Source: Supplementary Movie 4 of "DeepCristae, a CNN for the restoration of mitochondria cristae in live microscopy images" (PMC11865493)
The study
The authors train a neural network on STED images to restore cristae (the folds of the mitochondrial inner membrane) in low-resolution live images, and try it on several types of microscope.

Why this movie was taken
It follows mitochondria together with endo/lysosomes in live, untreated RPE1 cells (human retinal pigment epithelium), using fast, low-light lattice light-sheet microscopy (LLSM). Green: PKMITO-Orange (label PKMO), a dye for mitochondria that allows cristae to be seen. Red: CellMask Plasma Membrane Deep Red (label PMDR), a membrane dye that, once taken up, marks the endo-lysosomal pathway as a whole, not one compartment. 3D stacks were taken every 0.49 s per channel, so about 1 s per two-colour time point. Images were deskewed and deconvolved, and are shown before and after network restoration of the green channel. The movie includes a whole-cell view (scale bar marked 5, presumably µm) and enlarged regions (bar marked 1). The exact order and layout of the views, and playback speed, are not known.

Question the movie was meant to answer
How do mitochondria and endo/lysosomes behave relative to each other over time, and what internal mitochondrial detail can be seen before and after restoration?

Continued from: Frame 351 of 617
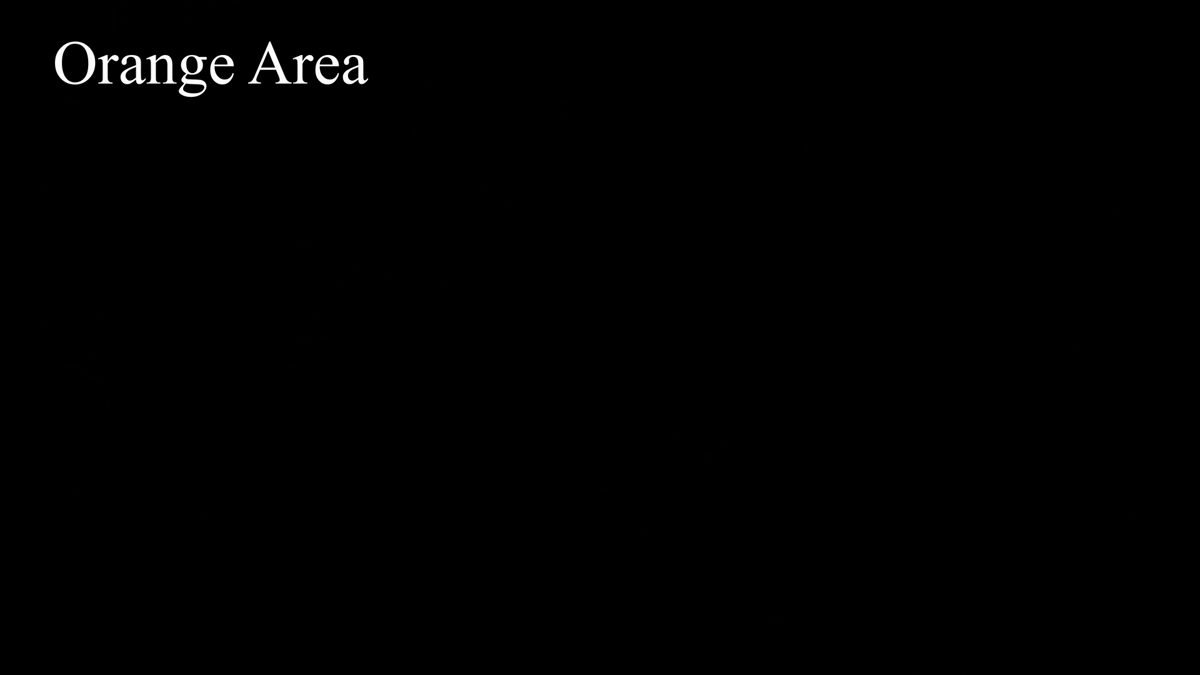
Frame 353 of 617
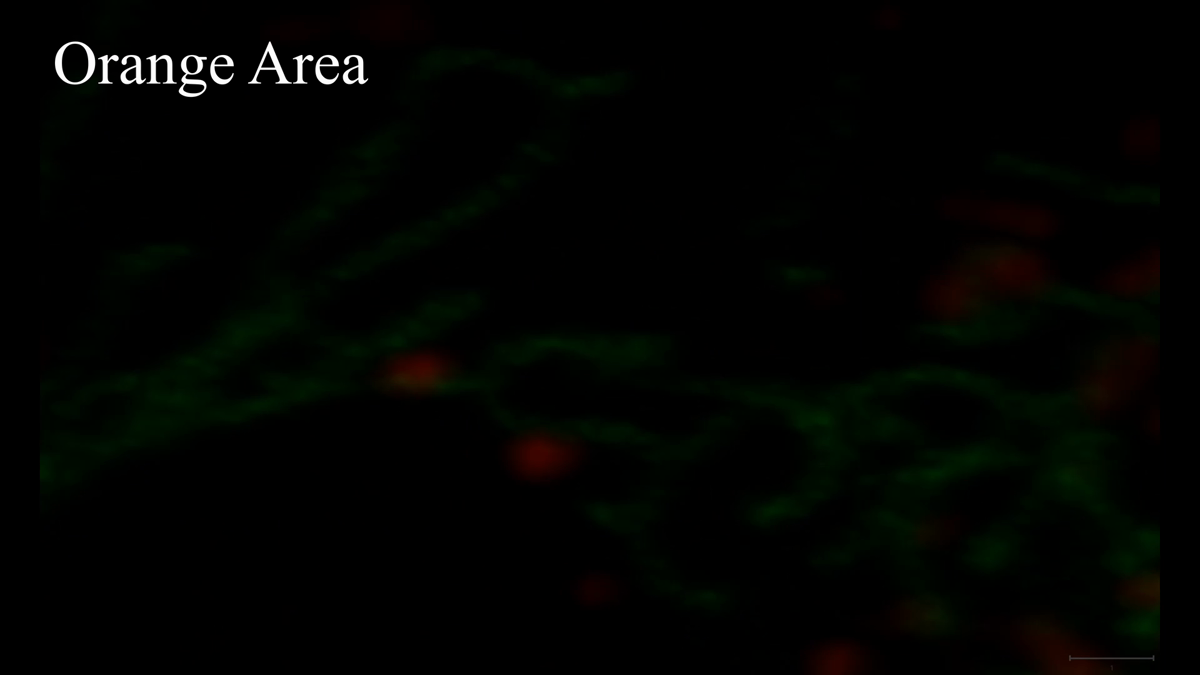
The cell's second region is the fan of mitochondria above the nucleus, arranged in two ways, but nothing can be said yet about movement, because the view is only fading in and the faint PKMO does not mean low membrane potential. On one side, long tubules converge into a bundle, probably aligned along shared microtubules. On the other, shorter curved tubules form loops and apparent branches, the sort of layout that repeated fusion and fission produce, though tubules crossing at different depths would look similar.

A thin mitochondrial strand runs along the nuclear rim and seems to link the bundle to a forked tubule. A PMDR body overlaps it, with a second just beside the fork's lower arm. Endo/lysosomes thus again lie near mitochondrial junctions, as in the first region. Puncta also sat on this rim in the whole-cell view, though whether they are the same ones cannot be traced. They are sparse beside the nucleus, so crowding explains them less easily than the denser PMDR group among the far tubules. Whether they stay with the strand as it moves will be the better test of tethering.

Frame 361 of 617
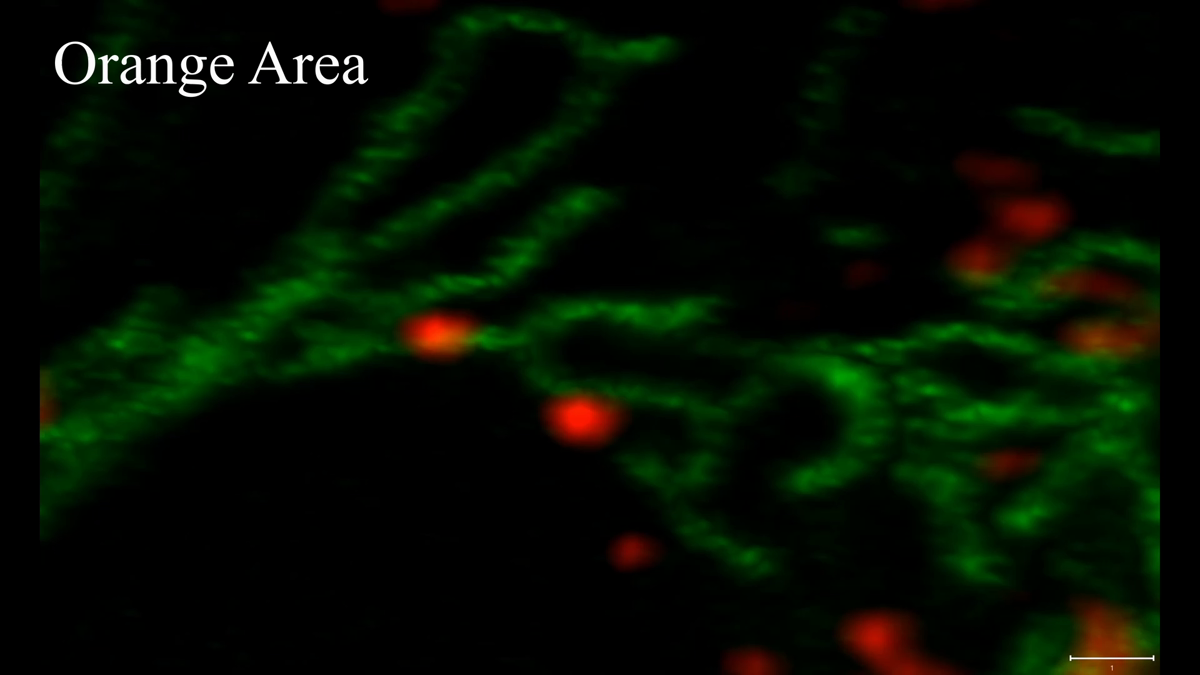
The bundle's outer mitochondria change length in opposite directions, while the fork beside it keeps its shape. This stretch is probably shown in reverse, so what looks like growth is probably shrinkage in the cell. On screen the short tubule above the linking strand reaches more than 1 µm further and a tip on the bundle's far side draws back by about 1 µm; in real order, the short tubule would be retracting as the far tip extends. Motor pulling along microtubules could do both, though the fade-in may have hidden a dim end and tilting out of focus could mimic a retraction.

The PMDR body on the strand and the one beside the fork's lower arm stay close to those sites. The whole region shifts together by about half a micrometre, so this suits tethering but barely tests it: both organelles could simply be carried along. The distant PMDR group regroups, with others beside nearby tubules, so mobility again varies between endo/lysosomes whichever way time runs.

PKMO shows ladder-like bands on the short tubule, consistent with cristae.

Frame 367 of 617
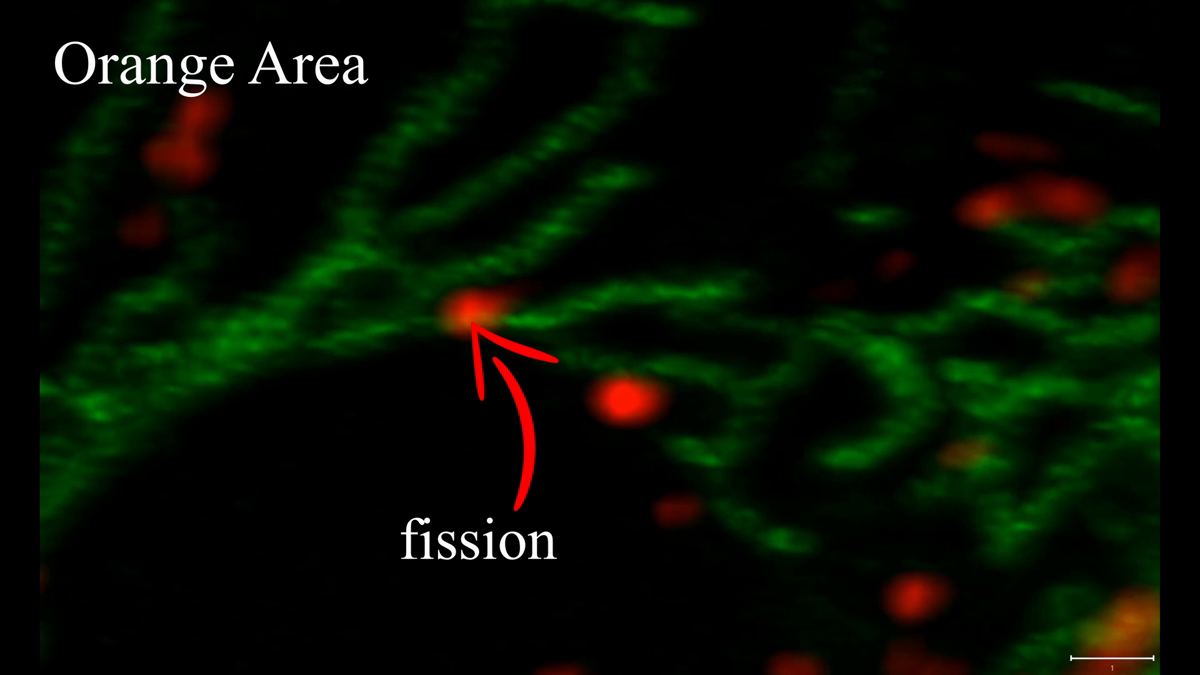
The thin strand joining the bundle to the fork still runs unbroken through its PMDR body, where the movie's own label marks fission. Dim PKMO reaches the body from the bundle, and the upper arm leaves its other side, so no gap shows, though the endo/lysosome would hide a constriction. In other mammalian cells, lysosome contacts can mark sites of Drp1-driven fission, which fits this placement, but proximity does not show that the body causes a cut.

These frames probably still run backward, because the fan grows more like its whole-cell appearance at the start of the movie. The fork's lower arm, which on screen dims at its root and separates from the stem, would then be joining the stem in the cell, unless tubules at different depths are sliding past each other. Likewise the PMDR cluster that appears to travel about 2 µm past the bundle would really be arriving at it, probably by motor transport.

Both nearby PMDR bodies drift with these mitochondria in either direction of time, and the one on the strand has a faint tail. Staying put is therefore not general to endo/lysosomes, which favours tethering here.

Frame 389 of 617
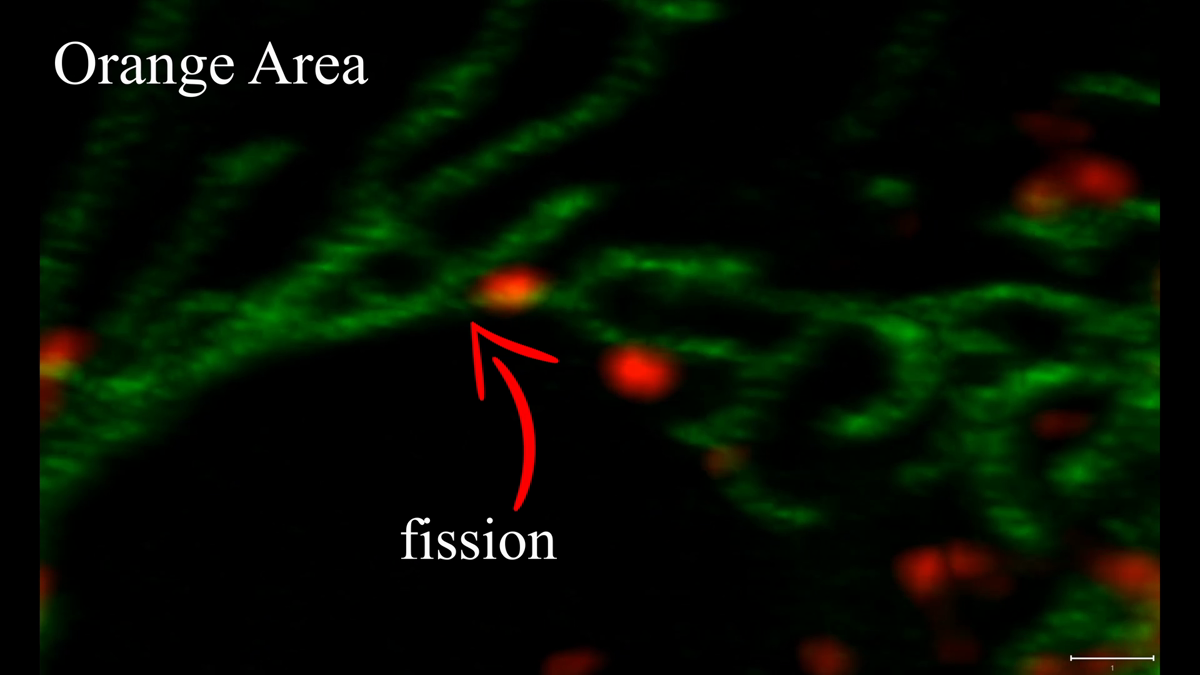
The marked fission is not complete: the strand stays linked to the fork, and its endo/lysosome is carried or slides about half a micrometre toward the fork. The movie turns round at the start of this interval and shows the time points just seen again in the opposite order. The PMDR cluster's apparent dash outward and quick return is thus one trip of about 2 µm shown twice, backward and then forward, not a reversal by opposing motors. The order now showing is probably the real one, in which the cluster comes in to the bundle and settles there.

In this order PKMO enters the body from both sides, but the stretch beyond it is thin and dim by the end, which could be Drp1 constriction, stretching or tilt. The fork's lower arm joins the stem and the fork opens, unless the root gap was only dimness or depth. The second PMDR body keeps pace beside that arm, which fits tethering, though both may share the same drift.

A mitochondrial tip extends out of the bundle by more than 1 µm, while the short tubule above the strand draws back by roughly 0.7 µm. Bundled mitochondria thus move independently.

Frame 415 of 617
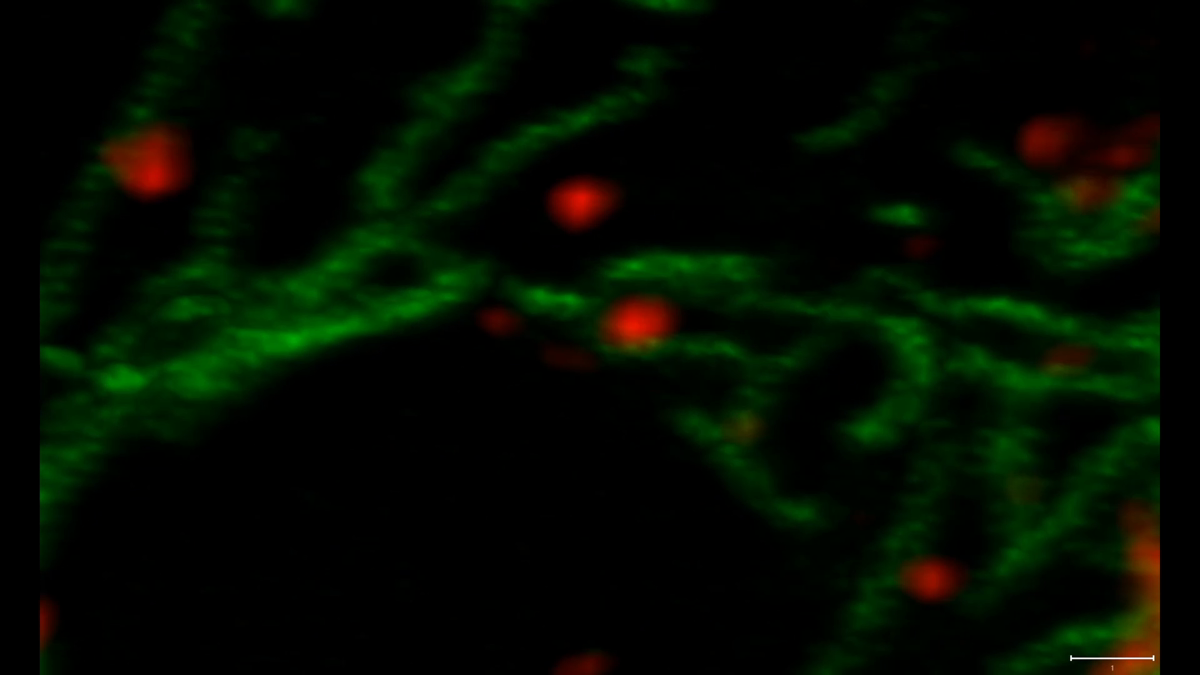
The strand now probably divides where the movie marked fission. The short tubule above it first shrinks back about 1.5 µm to the bundle, and then the PMDR body shifts off the strand's axis, exposing a blunt bundle tip and a separate strand end still attached to the fork. A narrow gap persists and is clearest at the end, which fits Drp1-driven scission better than the brief breaks seen earlier, although the ends stay close and tubules parting in depth remain possible.

A dimmer endo/lysosome, revealed at the gap as the bright body shifts, lingers while the bright one later jumps about 1 µm away. It then stretches and resolves into two faint puncta, by splitting or vesicles separating. Any tether to the bright body was therefore temporary, and the dim one could equally mark the cut. The second bright body moves up to the fork's root as the outer PMDR cluster, after travelling about 2 µm from the bundle, pauses beside a tubule.

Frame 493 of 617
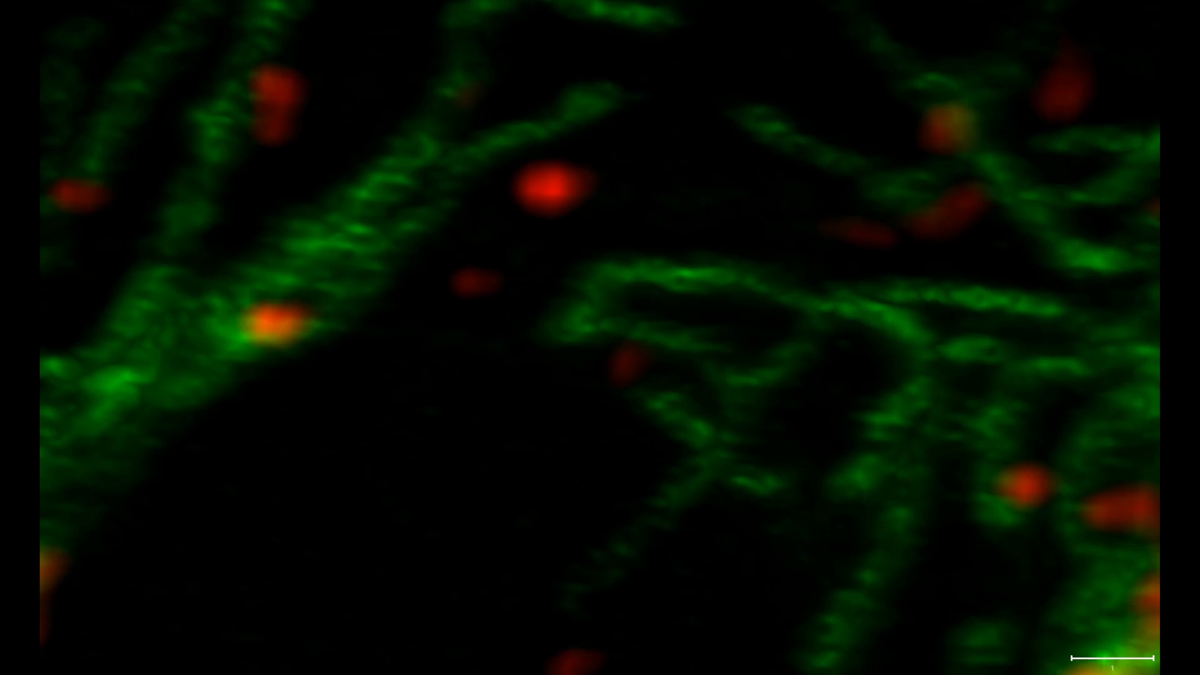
The strand's two halves now draw apart, making fission the stronger reading of the marked break. After staying close at first, the bundle tip withdraws into the bundle and the fork's end recoils the other way, widening the gap from a few tenths of a micrometre to about 2 µm without rejoining. Release of tension or opposing motor pulls could drive this. The fork's two arms later appear joined at a blunt end, by fusion or overlap.

The endo/lysosomes gather beside the gap as it opens, forming a lobed cluster that quickly disperses to the bundle tip and both fork arms. One bright PMDR body then travels almost 3 µm along the bundle, probably on a shared microtubule, leaving a dim one in the gap. They therefore meet the new ends only briefly, which argues against a lasting tether.

Below the fork, a tubule briefly closes a loop with its neighbour, then opens. PKMO rungs are clear across the bundle, consistent with cristae persisting after the break.

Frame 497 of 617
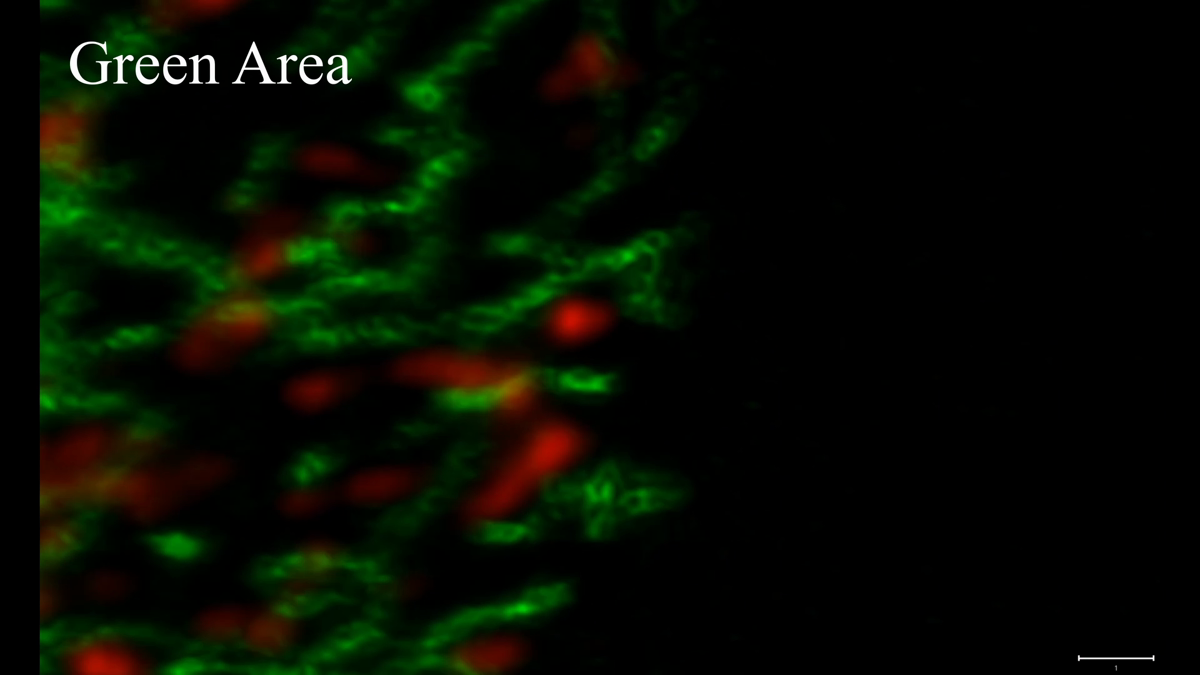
The cell's third region shows the mitochondrial network stopping at an uneven front on the side of the mesh away from the nucleus. The unlabelled space beyond is therefore thin peripheral cytoplasm or the outside of the cell, not the nucleus. The clock has restarted: the mitochondria and puncta here match the opening whole-cell view, so differences from the second region are not change over time.

Mitochondria here mix long tubules with short pieces. Two short pieces appear nearly end to end at the front, and PMDR signal arches over one and reaches the gap between them. This could be a recent fission, an approach to fusion, or one tubule dipping out of focus; only its later motion can tell. Endo/lysosomes are denser here, so chance meetings are likelier. Some are elongated in different directions, which a single imaging stretch does not explain; tubules, merged puncta or movement during a stack could.

PKMO shows rungs along tubules and a net-like pattern in two broadened ends, perhaps rearranged cristae or overlapping tubules.

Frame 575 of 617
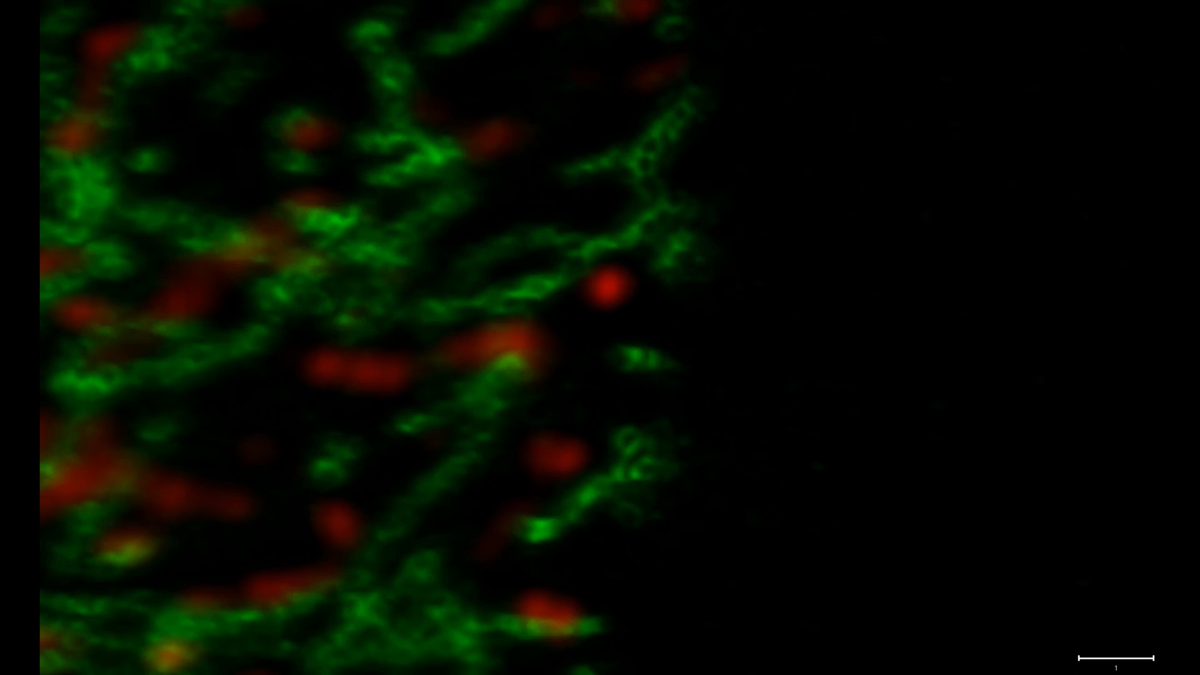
One endo/lysosome is held in place at the mitochondrial front while others around it rearrange. The movie labels it a static endosome, though PMDR alone cannot identify the compartment. It stays beneath the same forked mitochondrial tip, drifting about 0.6 µm in roughly the direction the tip drifts, and ends rounder. Tethering or lack of motor engagement would explain this.

Close by, the elongated PMDR body resolves into several lobes. One moves about 1 µm to the end of an oblique mitochondrion, where a PMDR cluster then persists, so the elongated shape was at least partly grouped vesicles.

The inner of the two "short pieces" I described now looks like the tip of that longer oblique mitochondrion. Its gap from the outer piece widens to about 1 µm, so they did not fuse; an earlier fission stays unproven. The lower net-like mitochondrion narrows late into a tubule with a looped end, favouring a folded tubule over rearranged cristae. Above, a tubule finally appears joined to the fork, by fusion or overlap.

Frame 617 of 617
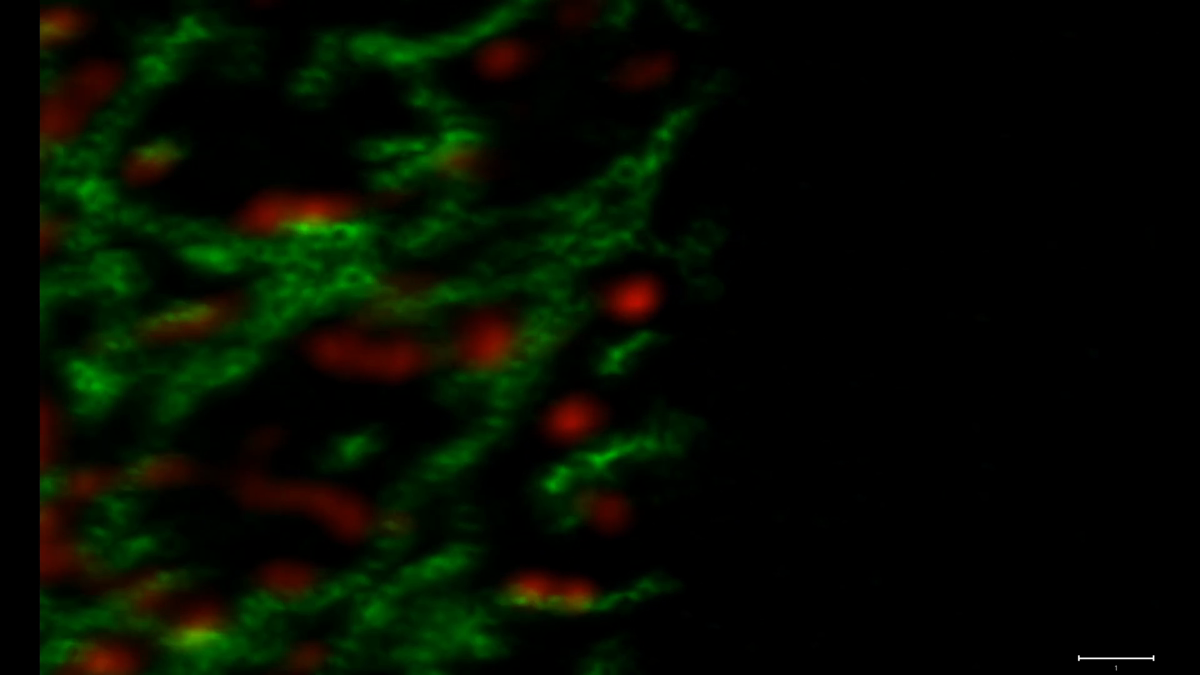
The oblique mitochondrion behind the front now grows about 1 µm past its endo/lysosomes and meets the forked network. The PMDR cluster caps its tip at first, then breaks up and shifts aside as PKMO passes it, leaving one rounded body against the tubule's flank. Motor-driven extension could end in mitofusin- and OPA1-mediated fusion, but the link appears only at the end, so overlap in depth remains possible. The cluster may mark the meeting site; its displacement shows it is no fixed cap.

The static endosome stretches briefly toward the fork, then rounds up, drifting only about 0.3 µm, which still fits tethering. The tubule above stays joined to the fork while the fork's lower arm dims and appears detached, by fission or tilt. At the lower front, a mitochondrial tip extends past its PMDR body, which remains alongside and becomes two-lobed; deeper puncta line up into a curved strand. PKMO rungs and net-like texture persist, consistent with cristae, though still not proof of individual folds.

